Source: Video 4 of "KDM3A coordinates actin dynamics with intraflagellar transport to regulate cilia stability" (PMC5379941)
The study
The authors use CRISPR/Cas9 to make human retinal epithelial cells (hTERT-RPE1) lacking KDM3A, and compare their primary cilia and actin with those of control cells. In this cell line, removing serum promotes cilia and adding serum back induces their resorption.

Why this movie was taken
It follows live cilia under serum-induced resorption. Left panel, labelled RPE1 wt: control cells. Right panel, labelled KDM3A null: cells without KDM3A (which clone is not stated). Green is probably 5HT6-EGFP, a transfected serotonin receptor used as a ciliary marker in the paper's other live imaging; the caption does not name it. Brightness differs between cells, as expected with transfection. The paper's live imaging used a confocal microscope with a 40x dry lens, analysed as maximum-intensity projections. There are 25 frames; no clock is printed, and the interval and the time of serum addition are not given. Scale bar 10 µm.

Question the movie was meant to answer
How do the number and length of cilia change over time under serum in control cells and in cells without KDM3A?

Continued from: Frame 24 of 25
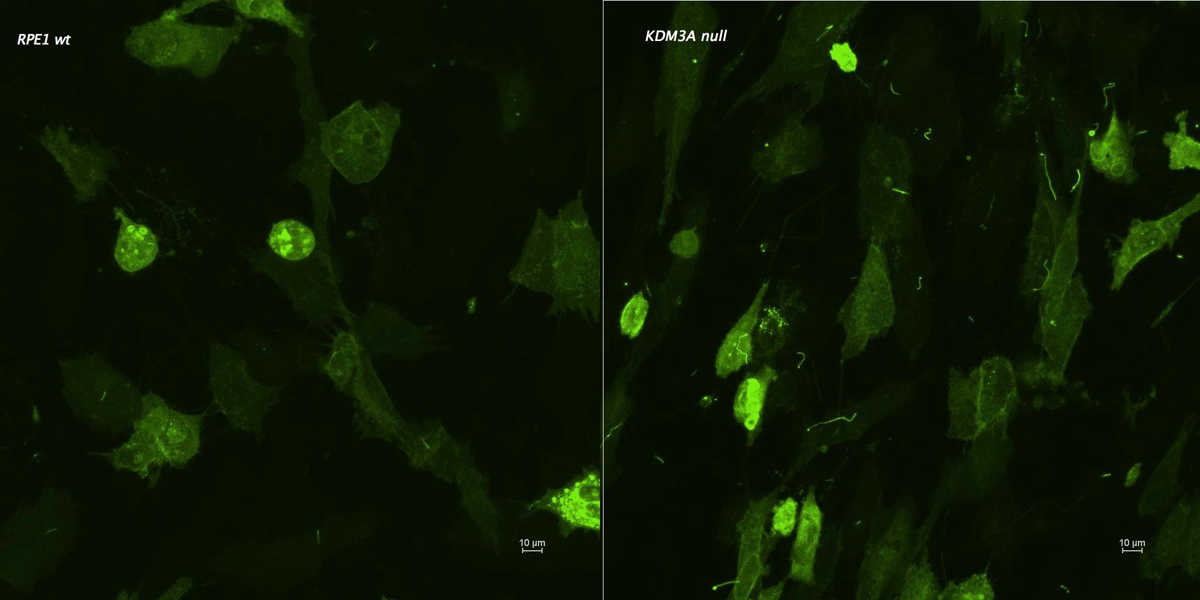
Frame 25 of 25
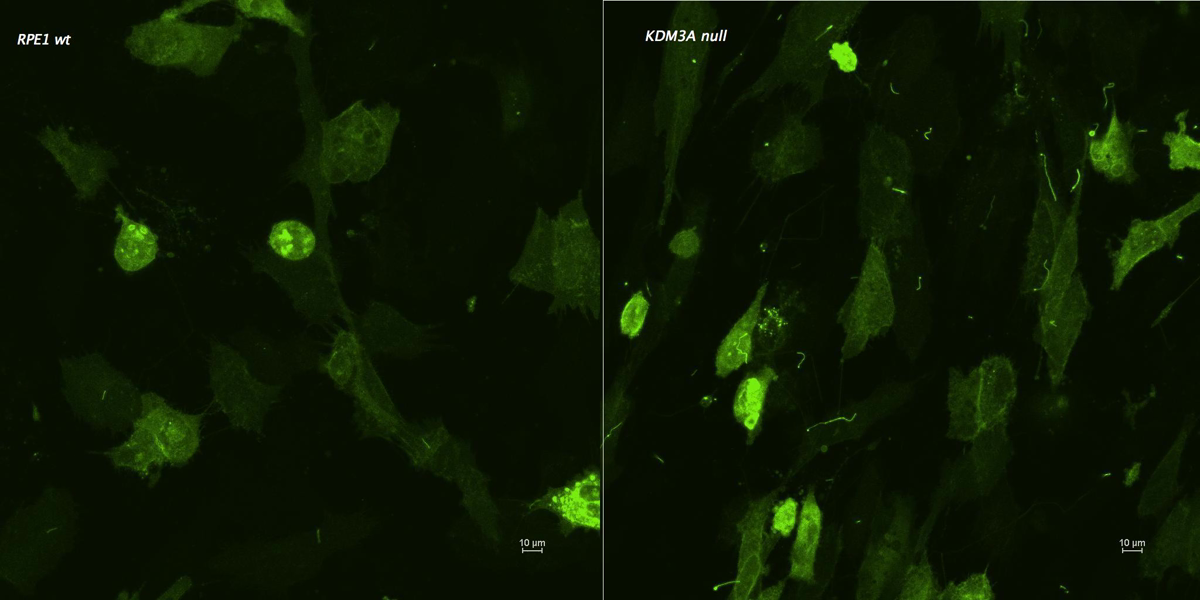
The final frame adds no further ciliary loss. The kinked null cilium keeps its shape at close to 30 µm, the five control rods stay short, and the control cilia lost earlier are still missing. Two short null cilia swing or foreshorten slightly, more likely through tilt than tubulin loss over one frame.

The cell bodies change little: the tapered null cell stays contracted with its wavy cilium, and the burst cell's puncta hold together. A control cell rearranges its margin and surface folds, probably by actin-driven ruffling. A dim, beaded strip of cell material at the tail of an elongated null cell disappears, and a blurred, out-of-focus clump hangs in its place. The strip has probably peeled off, perhaps dislodged by the debris that reached it one frame earlier.

Overall, cells without KDM3A carry longer and apparently more numerous cilia from the start, so KDM3A probably limits length before serum acts. About half of the traceable control cilia have since shrunk to dots or vanished, while most null cilia persist, some of them shortened. That pattern fits slower or less frequent resorption without KDM3A. Unmarked serum timing, tilt and a single field for each genotype keep it from being proof.

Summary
Primary cilium length reflects the balance between axoneme assembly and disassembly, and serum normally tips it toward disassembly. At frame 1, control cilia are mostly 5-10 µm; KDM3A-null cells carry more and longer ones, the longest 25-30 µm. Lengths hold through frame 4. At frame 5 the null field jumps by about 11 µm and the control field loses focus; by frame 6 a bright control cell has been lost. The dish was probably handled then, perhaps to add serum.

Control loss follows. A cilium of about 14 µm is 5-6 µm at frame 6 and a dot from frame 7. Three others, about 7-10 µm at first, shorten, bead or break up over frames 9-14. A fifth shrinks slowly to a dot by about frame 20. Five rods of 4-7 µm survive, including one that stood upright as a dot and lay down again by frame 21. Most null cilia persist; one shrinks from about 17 to 3 µm, another to a dot, and one or two more shorten strongly with some tilt. Separately, one null cell blebs from frame 4 and is gone by frame 13, and another bursts between frames 18 and 20.

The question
The movie answers this in part. Of ten traceable control cilia, five vanish or become dots by frames 22-25. Of 21 traceable null cilia, three or four fall that far, and the median projected length drops from about 9-10 to 6-8 µm. The null cells thus start with longer cilia and lose a smaller share. Length alone does not explain this: among cilia starting at about 6.5-14 µm, four of six controls are lost, but almost no null ones. In the paper's Video 1, all five parental cilia are labelled stable over nearly four hours, so loss is not inevitable under imaging, although its serum condition is not shown. Slower or less frequent resorption without KDM3A is therefore likely, not proven: the samples are small, there is one field each, serum addition is unmarked, tilt can mimic loss, and the marker reports membrane rather than axoneme.

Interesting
1. Several control cilia bead or split before vanishing (frames 9-13), and some leave a dot. Pieces may be pinched off, rather than all material returning to the cell; serum-induced shedding occurs in kidney cells [PMC6699714]. The fragmentation is clear, shedding a guess. Faster imaging with membrane and tubulin markers, plus collection of shed cilia from the medium, would test it.

2. Several persisting null cilia become more curved or folded after frame 6, while two of four measured control survivors straighten. Null axonemes may soften or buckle instead of shortening, or their surroundings may push on them. Confidence is moderate, because projection affects shape. Three-dimensional tracking and staining for acetylated tubulin would test it.

3. A rounded null cell with a curved cilium spreads into a tapered shape by frame 18, then retracts by frame 24, still ciliated. Axoneme stability may be uncoupled from cell-body contractility. The shape change is clear, its cause a guess. Live actin and cilium markers with a ROCK inhibitor, in both genotypes, would test it.

